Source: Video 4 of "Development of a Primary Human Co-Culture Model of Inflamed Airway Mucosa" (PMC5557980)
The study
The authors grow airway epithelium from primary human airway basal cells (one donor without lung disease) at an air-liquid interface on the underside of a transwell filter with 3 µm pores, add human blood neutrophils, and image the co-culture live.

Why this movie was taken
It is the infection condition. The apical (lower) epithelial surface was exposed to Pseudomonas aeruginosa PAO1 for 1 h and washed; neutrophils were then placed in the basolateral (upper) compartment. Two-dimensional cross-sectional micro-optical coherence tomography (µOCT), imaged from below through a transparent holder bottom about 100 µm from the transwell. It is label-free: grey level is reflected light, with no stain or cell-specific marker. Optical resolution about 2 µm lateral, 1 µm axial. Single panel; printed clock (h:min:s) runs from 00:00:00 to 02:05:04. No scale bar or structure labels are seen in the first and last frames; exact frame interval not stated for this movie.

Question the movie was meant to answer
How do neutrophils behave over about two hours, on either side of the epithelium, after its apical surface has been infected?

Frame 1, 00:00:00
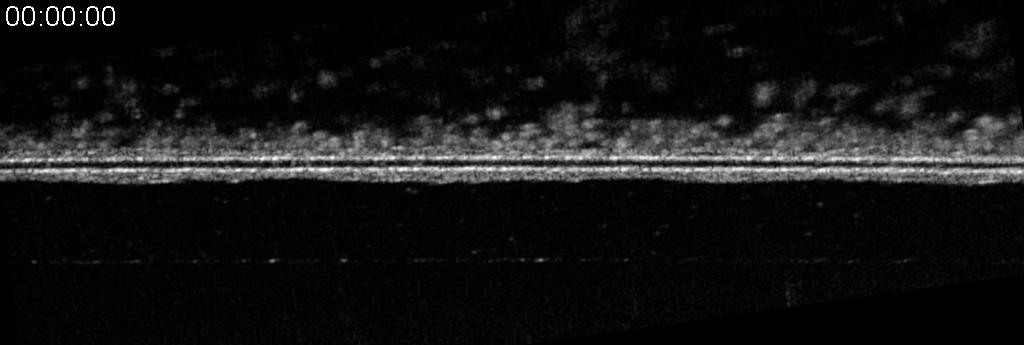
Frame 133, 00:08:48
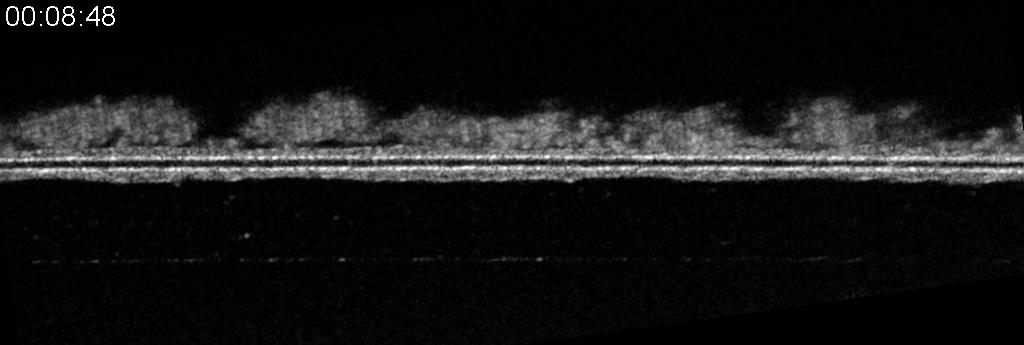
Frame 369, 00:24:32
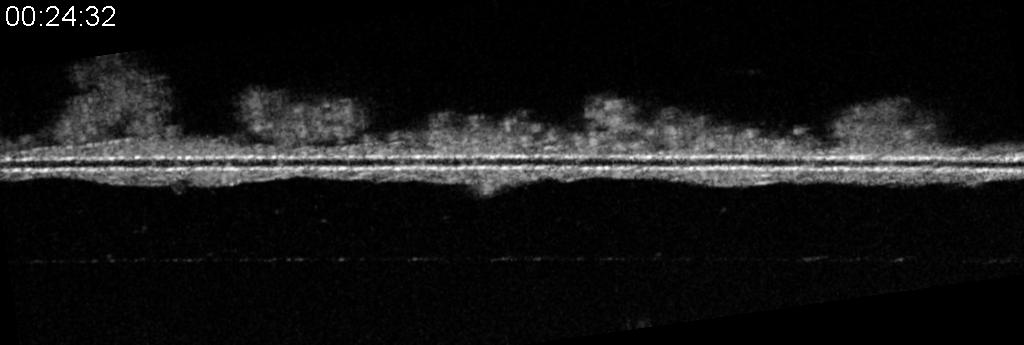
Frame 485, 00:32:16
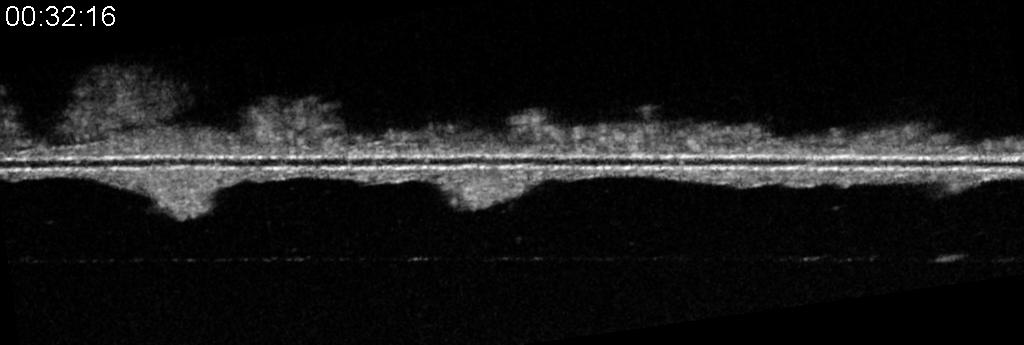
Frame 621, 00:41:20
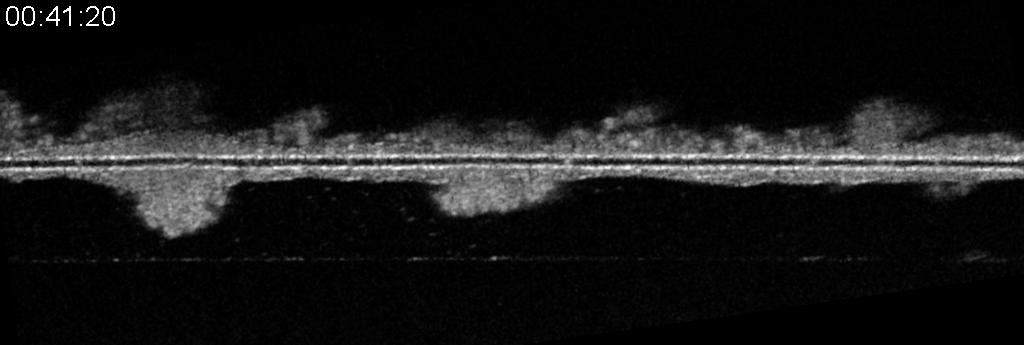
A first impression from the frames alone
Crossing sites seem to match thicker crests already present in the epithelium. Seen: in the first minutes, before any bulge, the epithelial band gently undulates. The left and central bulges later grow at or near its thicker crests. The right stretch that thickens later also lies on a broad crest, while the thin troughs stay free of large clusters for two hours. Inference: local epithelial state before neutrophils arrive (basal-cell-rich patches, stratified islands, bacterial microcolonies, looser junctions) may set where crossing occurs. That is not the simple expectation that cells cross where the barrier is thinnest. Only three or four sites are available, so chance is a real alternative.

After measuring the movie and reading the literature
Thick spots not shown to predict neutrophil crossing
The infected airway cell layer really is uneven before white blood cells cross it, but only one of four crossing sites in two movies began squarely on a thick spot and the largest one in this movie began in the thinnest notch, so a link between thickness and crossing is not shown, though four sites are too few to rule out a weak one.

The tests that would settle this, many crossing sites or volumes with an initial thickness map, cannot be run on these files. Two 2D movies offer four large sites. The section-wide correlation is also weak as a test: bulges planted exactly on crests were detected in only 6 of 13 cases here and 3 of 22 in the fMLP movie. The conclusion is therefore that a link is not shown, rather than that it is excluded.

What is seen: the epithelium is not flat before crossing. Its apical edge lies 14 to 21 pixels below the filter core, and the pattern is stable over the first five minutes (r=0.96) and present in the first frames.

The claim that breaches match crests holds squarely for 1 of 4 sites. Two more start on or beside a crest shoulder. The fourth, the largest breach of this movie at 60 minutes, starts in a sharp notch at the end of a thick patch, the thinnest column of the section. A faint bleb was visible in that notch from about six minutes, some 20 minutes before the mass. The mature mass later covers the neighbouring crest, which explains why it looks crest-centred in stills. On the right, early thickening occurs on one crest and at two thin places, and the crests at 725 and 975 gain little by 60 minutes. Two of five troughs stay free of large masses.

Initial thickness and gain at 60 minutes correlate at r=0.28 (p=0.17) here and 0.24 (p=0.21) in the fMLP movie. Pooled, the four sites have a mean percentile of 65 (p=0.16), and over half of all columns lie within 50 pixels of a crest. Results in favour of the idea must be stated: three of four sites are at the 70th percentile or above, and in the fMLP movie a brighter edge threshold gives r=0.50, p=0.01. That is one of ten threshold tests and gives r=0.14 here. Slope correlated with gain here (p=0.01-0.02) but not in the fMLP movie. Basolateral cover gave no rule.

Causes are untested: nothing in the movie marks bacteria, junctions or cell types. The paper describes clustering, aggregate breach and overall thinning on 3 µm pores (Figs 1-4, Supplemental Fig 2) and I found no local thickness analysis. The nearest opened paper, PMC5377939, already reports discrete and unevenly distributed crossing clusters. What remains is real relief with no demonstrated link to crossing.

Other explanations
1. Thick patches promote crossing (first reader): about 15 percent. For: 3 of 4 sites at or above the 70th percentile; Video 2 bright-edge threshold r=0.50, p=0.01 and next one r=0.35, p=0.05; Video 2 thickness at 20 min against gain r=0.50, p=0.054. Against: left site in a trough; no section-wide correlation here; the bright-threshold result is 1 of 10 threshold tests and is r=0.14 here; by 20 min cells are already entering.
2. Thin spots or step edges promote crossing: about 10 percent. For: the notch (1 of 4); slope against gain r=0.28-0.30, p=0.01-0.02 at 32-60 min here. Against: post hoc, absent at 12-24 min here, not in Video 2 (p=0.15-0.39 at 28-60 min).
3. Basolateral mounds set the site: about 3 percent as a stand-alone rule. Cover at 10-15 min against gain is negative or near zero and not significant; cover percentile at the four sites is 9, 41, 78, 35, no consistent rule.
4. Local chemoattractant, bacterial patches, or junction state independent of height: a possible cause under the main explanation, untested. Fig 3B shows patchy GFP-PAO1 in a separate preparation; Video 2 has discrete sites without bacteria, so bacteria are not required for focal crossing.
5. Imaging artefact in the relief: unlikely; stable and referenced to the filter.

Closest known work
Nearest opened: PMC5377939 (passages): µOCT of neutrophils crossing T84 to fMLP; same discrete, heterogeneously distributed crossing clusters with undisturbed regions between; no link to local thickness in the passages read. What would be new here is only a thickness rule, and that is not demonstrated. PMC7406857 (opened, passages): clusters on RSV-infected airway epithelium, suggesting coordinated or localised migration. PMC8437435 (opened, passages): endothelial junctional protrusions as neutrophil hotspots, local stiffness discussed; barrier-set sites, but endothelium and subcellular scale. From search abstracts only: PMC4699652 (P. aeruginosa, not neutrophils, crosses at division and extrusion sites); PMC11294460 (dendritic cells use multicellular junctions).

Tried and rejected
Thickness-gain correlation at 10 times (12-60 min) in two movies, and at 90 and 120 min here (p=0.16-0.19); Video 2 is negative at 12-16 min (r=-0.31, -0.19). Five edge thresholds; local slope; basolateral cover; thickness at 15-20 min (r=0.15-0.21 here; 0.24-0.50 in Video 2, best p=0.054). First Video 2 fit locked on the wrong line and was discarded, redone in a check. Slope p=0.01-0.02 rejected as post hoc and unreplicated. Planted-bulge power test: 6 of 13 and 3 of 22 detected, so null correlations are weak evidence. Area threshold failed to register the notch bleb before 22 min; direct brightness found it at about 6 min.

